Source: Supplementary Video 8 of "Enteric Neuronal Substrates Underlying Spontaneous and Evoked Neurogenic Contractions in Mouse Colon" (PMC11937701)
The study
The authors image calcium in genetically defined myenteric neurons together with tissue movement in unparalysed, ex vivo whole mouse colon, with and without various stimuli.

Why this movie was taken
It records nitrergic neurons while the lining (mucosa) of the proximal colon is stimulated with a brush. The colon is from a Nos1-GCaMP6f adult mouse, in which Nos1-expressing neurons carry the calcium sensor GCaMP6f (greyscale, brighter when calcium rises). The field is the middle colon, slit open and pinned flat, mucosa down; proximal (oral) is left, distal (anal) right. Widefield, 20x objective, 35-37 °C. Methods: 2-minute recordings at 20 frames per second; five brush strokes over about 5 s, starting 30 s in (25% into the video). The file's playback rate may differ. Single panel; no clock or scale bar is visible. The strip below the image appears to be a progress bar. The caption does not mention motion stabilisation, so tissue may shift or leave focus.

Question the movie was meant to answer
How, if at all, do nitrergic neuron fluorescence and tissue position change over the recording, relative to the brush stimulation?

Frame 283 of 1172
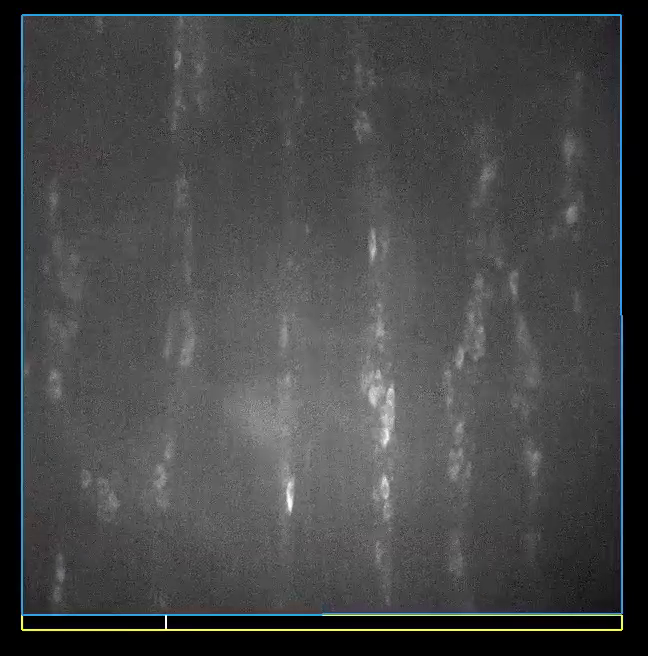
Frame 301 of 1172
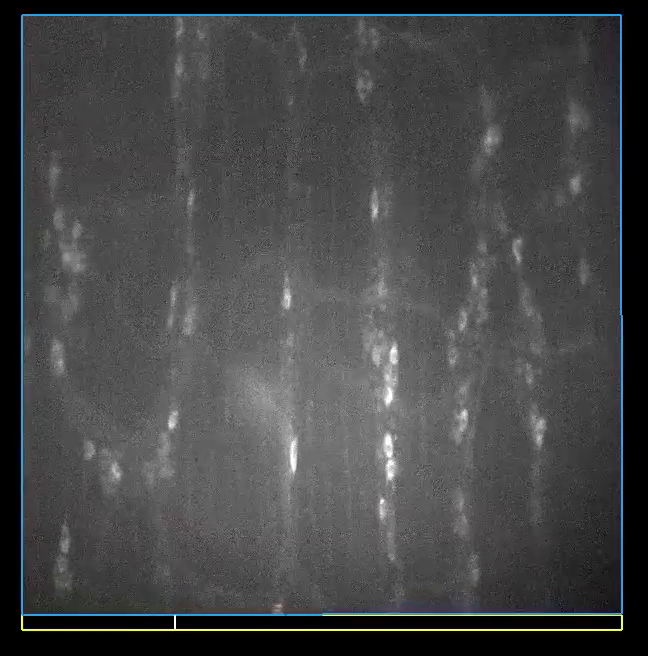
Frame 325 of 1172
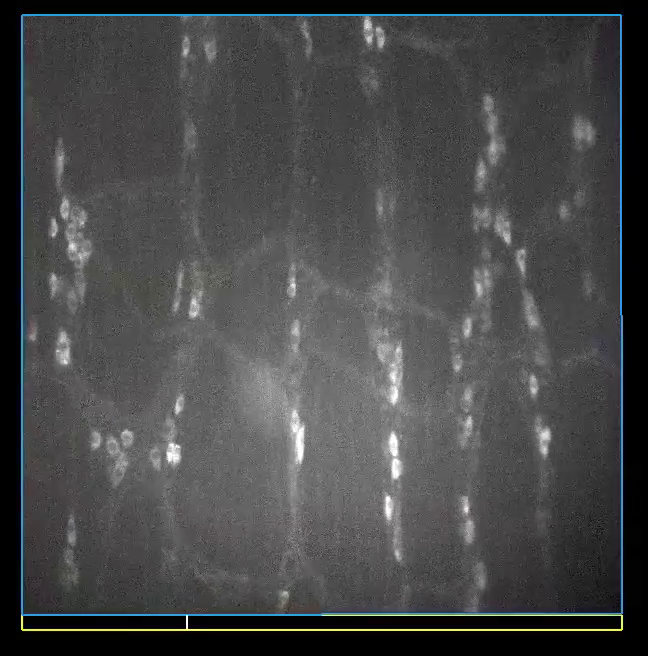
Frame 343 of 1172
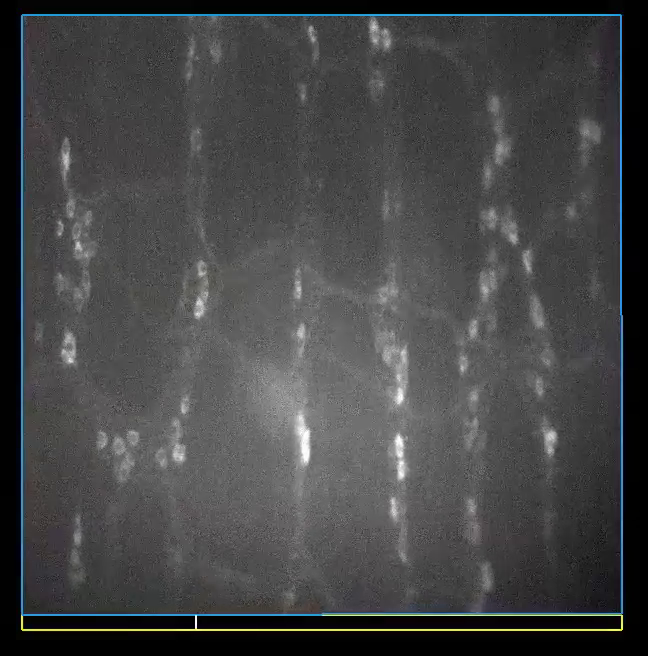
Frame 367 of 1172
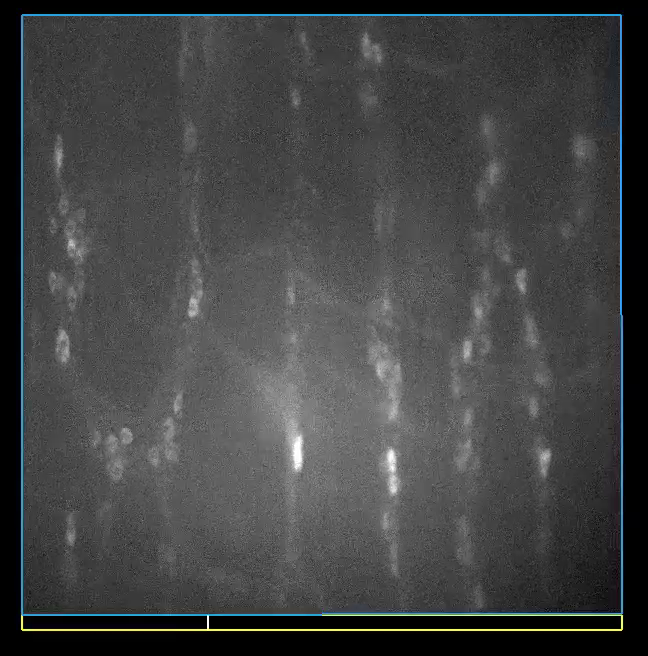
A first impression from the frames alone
One Nos1 neuron may act opposite to the brush volley: bright before it, dim during it, bright again in the oral haul. Seen: a soma at this site stands out in frame 283, is weak in 325-343 when most neurons are bright and in sharp focus, and is bright again beside its partner in 460, then in 569 and 1003. It dims when focus improves, so defocus cannot explain the fall. Established: some colonic nitrergic neurons start and others stop firing at motor-complex onset. Inference: it may belong to a class inhibited, or deprived of drive, by the proximal brush and recruited with contraction, such as an interneuron. Its spontaneous bursts could also have missed the brush by chance.

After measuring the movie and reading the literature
Self-bursting gut neuron overlaps brushing, not silenced
One gut neuron that looked as if brushing had silenced it was firing irregular bursts throughout the recording: one of about ten began just before the brushing, peaked during it and then ended much as the other bursts did.

The first reader saw one Nos1 neuron bright just before the proximal brush, weak during it and bright again in the contraction, and suggested a cell inhibited by the brush and recruited with movement. The decisive test, repeated proximal brushing of this cell, cannot be run: only one such trial is supplied. All that follows is about one cell.

I tracked the two-cell site through the movie. It is the same cell throughout, and its flat partner shows the brightness changes are not focus. That part stands.

Its relation to the brush does not. Methods put the brush at frames 293-342. The burst begins at 283, but its largest peak is at 307, inside the window, with another transient at 337. Early in the brush the cell averages 68 grey levels, against 75 just before and 30 at rest; it then drifts to rest, not below it relative to its partner. The stills at 325-343 caught the tail.

The cell makes 7-10 bursts, depending on threshold. At the threshold giving ten, the brush burst is the longest (56 frames, next 50) and decays in 20 frames, against 4-32 for the other nine. A burst of similar size came 20 s before the brush, and three came at frames 875-1033. Against this reading, a drop as large as that from pre-brush to late brush occurs in only 8% of shifts of its own trace, and the long quiet spell before the burst makes the coincidence slightly striking. The mean over the whole brush window is nevertheless high (94th percentile; 92nd-98th if the window is moved by a few frames), so brush excitation is as likely as inhibition.

Among tracked neighbours, with the pair excluded, 5 of 8 fork cells rose during the brush but only 1 of 8 cells in its own row; 1 of 8 row cells fell. Lacking a sustained rise is thus usual in this row.

Video 9 shows the same pair under distal brushing. The cell is active before and through most of the brush, then at its floor (18) during contraction, including a period when the field is sharp. In Video 8 it bursts during and after the haul. So recruitment by contraction failed in the one trial that could test it.

The source paper reports spontaneous nitrergic activity, brush responses in most but not all cells, and off, on and non-responding classes; Figures 8, 10 and 5 plot no suppressed cell. PMC4639702, opened, reports nitrergic cells that stop or start at motor-complex onset. What is seen is irregular bursting that overlaps a brush. Chance overlap is inferred; cell class and inputs are untested.

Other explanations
(1) Brush inhibited the cell or removed its drive: about 6%. For: 5 of 8 fork cells rise while L falls; 8% of shifts. Against: about 2 s of full activity in the brush, a transient at 337, longest of 10 bursts, ordinary decay, no undershoot.
(2) Brush excited the cell on top of a spontaneous burst: about 7%. For: peaks at 299, 307 and 337; window mean at the 94th percentile. Against: onset precedes the brush and the population rise (~299); correlation with the population ripple 0.31, below the partner's 0.48 (that population average included approximate tracks).
(3) Focus, motion or a different cell: <2%.
(4) Contraction-recruited cell (a separate part of the reader's interpretation): not supported. Video 8: 21-22 just before and at haul onset, 36 in 395-415, 25 in 417-439, 55 in 441-475, with similar bursts long after. Video 9: 52 before, 18 in contraction (413-760). Field sharpness was not reduced in 413-600 (8.07 and 6.95 against 5.91 before), so defocus does not explain the loss there; it was lower in 601-760 (4.58).

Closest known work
PMC4639702 (opened, passages read): in nNOS-GCaMP3 mouse colon some spontaneously active nitrergic cells fall silent and other, silent cells switch on at motor-complex onset; oral elongation appeared to suppress transients in some cells in all-neuron imaging. Same: ongoing spontaneous firing, mixed on/off behaviour. Differs: no brush-suppressed nitrergic cell in the passages read.
PMC11937701 (source, opened): spontaneous nitrergic activity, brush responders, off/on/non classes in this same preparation. Differs: does not single out this burster.
PMC6416298 (abstract opening only): tonic nitrergic inhibition in proximal colon.
Left as new: only the trace of one irregularly bursting cell, which supports no new claim.

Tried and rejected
Focus, motion and cell swap: rejected by tracking plus the flat partner. Suppression below rest: none during the brush once referred to the partner. Truncated burst: the brush burst is the longest of 10 at threshold 45 (second longest at thresholds 38, 50 and 55). Ripple locking: weak (0.31). Contraction recruitment: fails in Video 9. Brush specificity in Video 9: L is not depressed by distal brushing (57.0 in 300-349, 79th percentile of shifts within frames 1-349). Video 9 from frame 997 is a splice to another field, excluded. My first neighbour count wrongly included the pair and a baseline containing the burst; replaced by a check.

